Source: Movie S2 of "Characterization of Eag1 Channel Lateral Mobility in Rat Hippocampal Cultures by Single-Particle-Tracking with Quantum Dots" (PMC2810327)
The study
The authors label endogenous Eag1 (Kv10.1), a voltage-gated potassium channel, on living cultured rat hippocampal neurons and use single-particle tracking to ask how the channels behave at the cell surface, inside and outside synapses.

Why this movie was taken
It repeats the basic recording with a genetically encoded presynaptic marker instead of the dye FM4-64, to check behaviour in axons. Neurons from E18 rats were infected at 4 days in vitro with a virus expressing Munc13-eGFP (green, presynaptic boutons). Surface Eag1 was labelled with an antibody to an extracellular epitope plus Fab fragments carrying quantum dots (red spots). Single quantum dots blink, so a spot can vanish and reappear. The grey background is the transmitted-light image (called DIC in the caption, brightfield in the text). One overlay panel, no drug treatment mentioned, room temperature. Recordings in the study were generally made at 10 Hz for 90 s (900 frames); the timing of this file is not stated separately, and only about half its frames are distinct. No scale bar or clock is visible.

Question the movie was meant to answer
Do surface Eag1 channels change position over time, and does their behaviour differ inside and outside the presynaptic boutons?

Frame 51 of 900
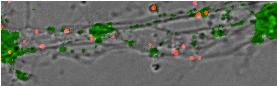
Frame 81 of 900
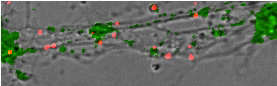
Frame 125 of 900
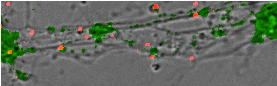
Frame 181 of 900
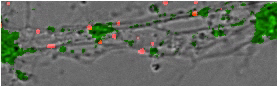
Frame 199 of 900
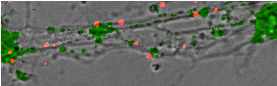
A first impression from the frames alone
One Eag1 spot is locked in place for most of the recording while another channel passes it. Seen: from about frame 45 to 899 a blinking spot recurs at nearly the same point on neurite without Munc13 signal. A mobile channel merges with it near frames 660-671 (one stretched signal at 668), is separate on the far side at 693, and runs on. A barrier across the whole neurite should have stopped or turned the mover. Inference: the hold acts on that one channel (tether, nanodomain, receptor-like scaffold or unmarked synapse), or the dot is stuck to glass or lies on another process. It outlasts most holds seen at Munc13 margins, so the tightest confinement here is not at a marked release site.

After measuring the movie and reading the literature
A stuck channel spot passed by another
One labelled potassium-channel spot stays at the same point on or beside a nerve-cell process for the whole recording while another spot moves past it once for certain, and the simplest account is that it belongs to the roughly 30% of labelled channels that the authors had already counted as immobile.

The decisive tests are missing. There is no recording without primary antibody, no dots known to be on glass, no depth information and no staining afterwards. What follows describes one dot in one movie.

The first reader saw an Eag1 spot that stays put away from Munc13 signal while another spot passes it. The pixels bear this out. The spot sits at (191.4, 57.5) px and is present in 332 of 450 kept frames. Its mean squared displacement is flat, 0.15 px² at one kept frame and 0.18 px² at one hundred. The same detector gives a moving dot 7.4 px² at the shortest lag, so it can see motion. The red layer is thresholded and blocky, so these are upper limits. The spot blinks off and returns to the same pixels.

One passage is clear. The mover approaches from the left at frame 653, roughly doubles the local brightness at 655-667, stretches the shape at 669 and stands alone to the right at 671; both dots are seen side by side at 679-695. A second, opposite passage at frames 49-139 is probable, but identity is lost in the merge. A third approach turned back. One correction: the spot did not arrive at about frame 45; it flickers there from frame 13.

The biological reading is weaker. A complete barrier is excluded only if both dots share one membrane. The site is a junction on the neurite's rim, and a flat projection cannot show that. Movers do not spend more time there than at other points. Six of twelve long-occupied points in the field behave as fixed; three lie on or beside Munc13 and three away from it, so fixed dots show no preference in this tiny count. Whether the tightest hold is off Munc13 is undecided: a dot on Munc13 at (11,51) is tighter over short times but looser, on few samples, over 20 s.

The paper already has a place for such dots. It reports 70.3% mobile, calls the rest immobile (D below 0.008 µm²/s), and analyses only mobile ones. At an inferred 0.2 µm per pixel this dot is far below that limit. All figures were viewed; none shows where immobile dots sit or whether others pass. Near-immobile receptors beside free ones, outside synapses, are known for alpha7 nicotinic receptors.

I conclude that this is most likely an ordinary immobile particle with one well-recorded bypass. Whether a channel is anchored or a label is stuck cannot be told here.

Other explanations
1. Dot stuck to coated glass or debris (0.25). For: no detectable motion in 90 s; site on the neurite's outer edge beside a thin side process. Against: QD-Fab alone gave no signal (data not shown) and acid strip removed >90%; two top-edge dots that appear off the main neurites jitter more (SD 0.41 x 0.27 and 0.55 x 0.61 px), but they are cut by the frame edge and not proven glass-bound, so this is weak.
2. On a different process or height at the junction (0.15). For: residual mover positions at x=190-193 have median y 55.5 against 57.5 for the fixed dot, but mask subtraction biases this. Undecided.
3. Stalled endosome (0.1). Against: imaging within 20-30 min and acid-strip result.
4. Several dots revisiting one binding site during dark gaps (0.05). Same position argues against; not excluded.
5. Complete barrier across the neurite: excluded by the one clear passage only if both dots share a membrane. Partial barrier: not supported; dot-visits near the site (65 kept frames in x=188-194, contaminated by the fixed dot) do not exceed other places (71 at x=140-146, 66 at 176-182).
6. Hot pixel or frozen frame: rejected by blinking, spot shape and additive brightness.

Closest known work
Nearest: PMC2810327 (source, opened). Same preparation and label; reports about 30% immobile Eag1-QDs; gives no location and no bypass. What is left as new: one immobile dot placed away from Munc13 signal and one clear bypass.
PMC2901346 (opened, passages): QD-labelled alpha7 nicotinic receptors; near-immobile dots and confinement in extrasynaptic clusters alongside free ones; different protein and cell type, with cluster markers.
PMC6380216 (opened, passages, review): Kv2.1 half free, half in clusters; QD work showed corralled rather than statically tethered channels; different channel.
PMC10278981 (opened, passages, commentary): SK channel QD tracking and cytoskeleton; no bypass in passages read.
PMC5779237 (opened, passages): AMPA receptor mobility with probes of different size; its abstract bears on large-probe caveats.
PMC6497228 (abstract opening only): model of actin rings limiting axonal diffusion.

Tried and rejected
Drift by transmitted-light registration: zero shift, but the layer is frozen, so the test is empty. Arrival at about frame 45: rejected, dim flickers at the same place from frame 13. My first conclusion that a Munc13-positive dot is as tight: holds only at short lags, not at 20 s, so the ranking is undecided. Movers lingering at the site: no excess over other places. Mover path relative to the dot: biased, inconclusive. Movie S1: too small. Comparison with glass-bound or Fab-only dots: no such recording.

